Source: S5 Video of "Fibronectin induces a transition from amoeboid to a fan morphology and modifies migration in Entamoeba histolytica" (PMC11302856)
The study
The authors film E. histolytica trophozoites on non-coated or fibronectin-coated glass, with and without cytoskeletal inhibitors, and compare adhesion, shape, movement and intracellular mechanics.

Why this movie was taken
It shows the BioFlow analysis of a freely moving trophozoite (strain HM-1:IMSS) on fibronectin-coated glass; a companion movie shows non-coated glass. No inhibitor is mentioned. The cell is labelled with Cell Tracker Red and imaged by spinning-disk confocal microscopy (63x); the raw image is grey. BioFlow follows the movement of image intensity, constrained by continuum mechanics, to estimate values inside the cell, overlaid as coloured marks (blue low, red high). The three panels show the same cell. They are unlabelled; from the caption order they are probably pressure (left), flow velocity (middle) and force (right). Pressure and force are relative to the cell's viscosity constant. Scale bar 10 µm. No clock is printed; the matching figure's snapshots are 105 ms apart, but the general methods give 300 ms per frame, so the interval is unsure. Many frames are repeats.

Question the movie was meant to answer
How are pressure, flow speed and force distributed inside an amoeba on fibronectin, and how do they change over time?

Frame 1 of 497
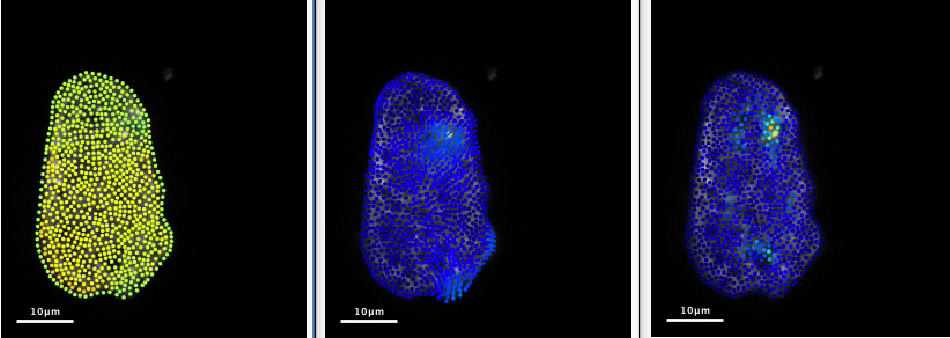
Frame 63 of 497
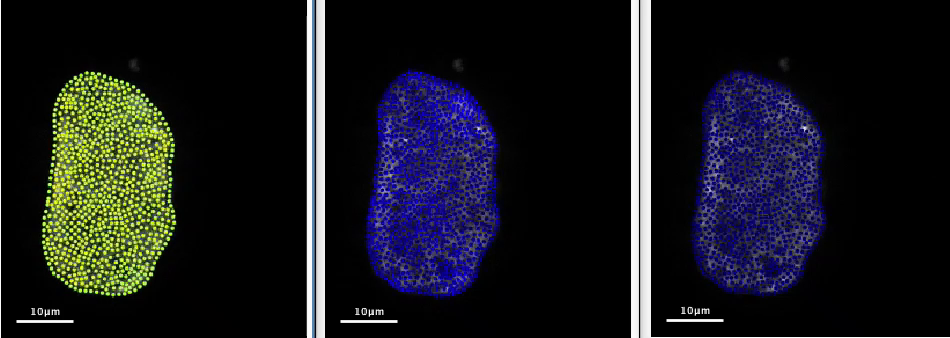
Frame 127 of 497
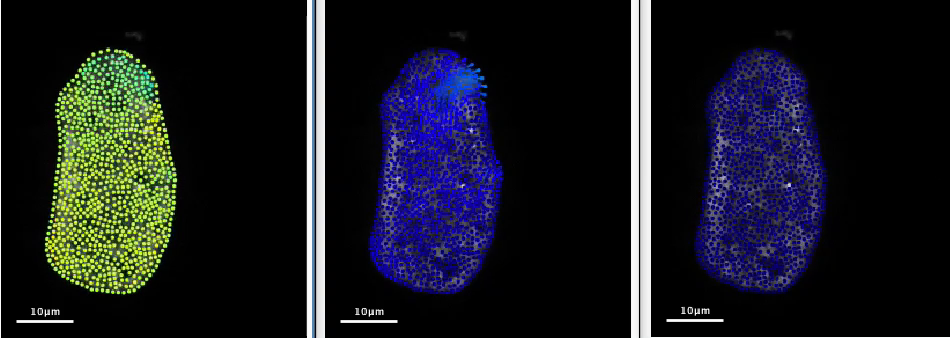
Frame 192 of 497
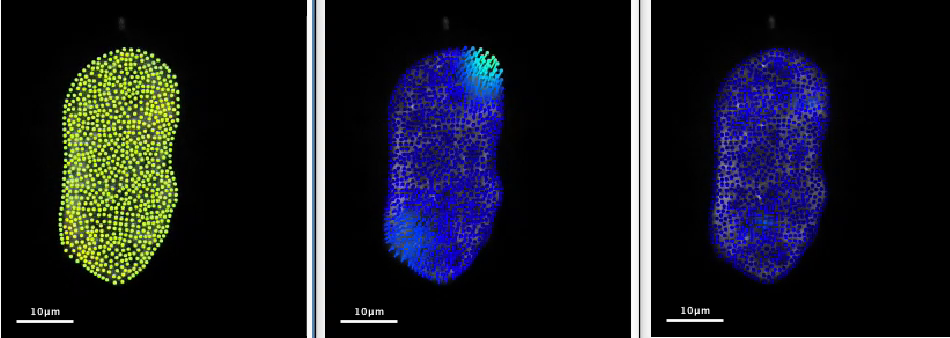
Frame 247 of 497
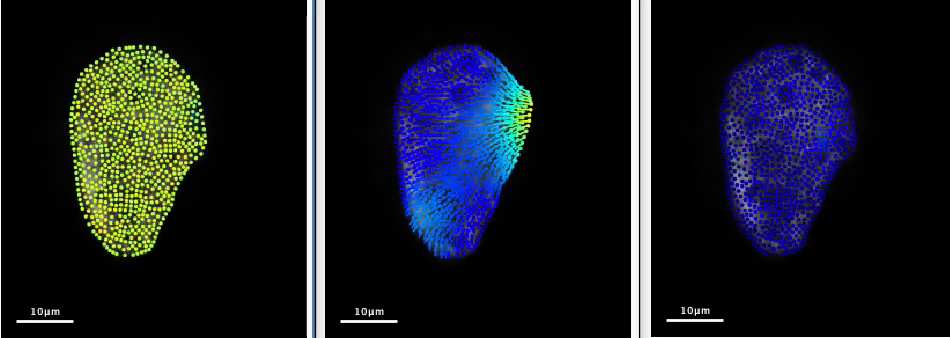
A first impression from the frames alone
Force patches often appear where the next outflow later breaks out. Seen: several interior force patches lie just behind a margin that starts to stream a few distinct images later. The patch at frame 1 precedes the flank burst at 15-29. The weak patch near the upper flank at 155 precedes outflow near there at 183. The bands at 211 precede flank outflow at 225 and 239. Patches under the lower flank at 267-295 precede outflow there at 304. The band at 365 lies beneath the second front that is open at 379. The notes compared force and flow mainly at the same moment and found no constant relation; a delayed, site-specific relation could have been missed. Inference: local cytoskeletal pulling or cortex rearrangement may prepare a site for yielding. Established: earlier BioFlow work on this species, as cited in the summary, had flow leading force, so force leading flow would be the opposite order. Against it: outflows around 85-127 and 337-351 have no clear precursor, and fronts and patches share the same side of the cell, so chance overlap is likely to be high.

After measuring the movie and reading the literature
Force flashes weakly foreshadow where one amoeba bulges
In one amoeba on fibronectin, brief computed "force" flashes share the side where cytoplasm streams out and carry a faint hint of later streaming there, but only 3 of 15 flashes were followed by a new outflow at their own site, and the one other cell available, on plain glass, gave no such event.

An amoeba on fibronectin advances by letting cytoplasm break out at one place after another along its front flank. The first reader noticed that patches of computed internal force seemed to sit behind the margin that would yield next. If true, force would prepare the site, opposite to the published whole-cell order in this species, where flow rises before force (PMC5569094).

The count does not bear out "often". In this one cell 3 of 15 flashes were followed by a new outflow at their site, against 1.2 for random same-side sites (p=0.11), and 1 of 15 if the site had to stay quiet until the flash ended. Five of ten outflow onsets had force there beforehand, against 3.4 expected (p=0.11). Flow during the flash is at least as common (7 of 15).

The movie holds about 118 distinct images and its panels advance together. Decoded flow agreed with independently measured contour motion (r=0.68). Force comes as flashes lasting one or two images, sometimes covering most of the cell.

The reader's examples are mixed. At frame 1 flow is already present at the patch. The weak patch at 155 is the tail of a flash at 151, and outflow there then fades. The sequence 203-227 is fair: broad force, a peak as outflow starts, then full outflow. Onsets at 78, 110 and 436 had no preceding force.

Two regressions favour the reader. With present flow removed, force predicts flow two images later (partial r=0.11, same-side p=0.016), survives dropping any event and vanishes in reversed time. At sites that are quiet now it also predicts later flow (corrected p=0.046). But neighbouring lags fail the same-side test, the lead-lag asymmetry is not significant, and the effect lasts to eight images without a defined delay. The glass cell gave no new outflow after 3 flashes and no quiet-site effect (p=0.49).

So co-location on the active flank is seen, with a faint predictive hint. Cause is untested: no actin or myosin is labelled, and BioFlow's force is a penalised term of the fit printed some eleven orders below the pressure gradient in the same units.

Fig 8B prints the best case without comment; Figs 7 and 9 and the Methods contain no timing analysis. Myosin gathering before blebs is known in Dictyostelium (PMC9037949). A decisive test needs raw BioFlow output from the paper's other fibronectin cells, with a myosin II label.

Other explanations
1) True local mechanical preparation before yielding, about 22%. For: quiet-site test and two-image partial effect, robust to event removal; the 203-227 sequence. Against: event counts not significant, no specific delay, one cell, no marker.

2) BioFlow force is largely a regularised correction to the flow fit, flashing when image change is poorly explained (protrusion starting, out-of-plane motion); about 20%, may coexist. For: force is the penalised control in the 2017 cost function (the 'last version' used here may differ); flashes are brief and can cover most of the cell; printed force (about 7e-8 m^-1 s^-1) is some eleven orders below the printed pressure gradient (0.008 per um per s, i.e. 8e3 m^-1 s^-1), so a unit error or a negligible term (inference). Against: no match of flashes with raw intensity change (rho -0.46, and no consistent local correlation), though markers hide most of the raw image, so this is weak.

3) Panels out of step: rejected.

4) Force consistently follows flow at each site: not supported; correlations are broad on both sides of zero.

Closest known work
Nearest: PMC5569094 (opened), BioFlow in E. histolytica. Same method and species. Whole-cell ranges: pressure leads velocity by 1.1 +/- 1.7 s and velocity leads force by 0.9 +/- 1.2 s (n=10), the opposite order. No site-by-site timing in the passages read.
PMC9037949 (opened): Dictyostelium myosin II clusters and accumulates before bleb nucleation at or beside the site (51 blebs, 20 cells). Same idea of local preparation with a direct marker; different species, no inferred force.
PMC8666840 (opened): fan-shaped and amoeboid Dictyostelium; retraction gives larger traction than protrusion, myosin peaks after expansion. Substrate traction, not internal force.
PMC12140418 (opened): E. histolytica traction on fibronectin; no force-before-protrusion timing in the passages read.
PMC10217974 (opened): no BioFlow analysis found.
PMC5532237 (abstract only): geometry predicts bleb sites.
Left as new: only a weak site-specific force-then-flow association in one E. histolytica cell.

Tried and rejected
Panel desynchronisation. Raw intensity jumps as the trigger of force flashes: no association, weak test. Dominance by the Fig 8B event: dropping it leaves the two-image effect. Simple space-time correlation as proof of a lead: broad peak, asymmetry not significant. Whole-cell force-flow lag: too smooth to decide. First boundary-motion kymograph was blank from a masking error and was recomputed; the S4 event test crashed once and was rerun. Splice and frozen tail after frame 460 excluded. Many lags and thresholds were tried, so isolated p values near 0.02-0.05 should be read as hints.

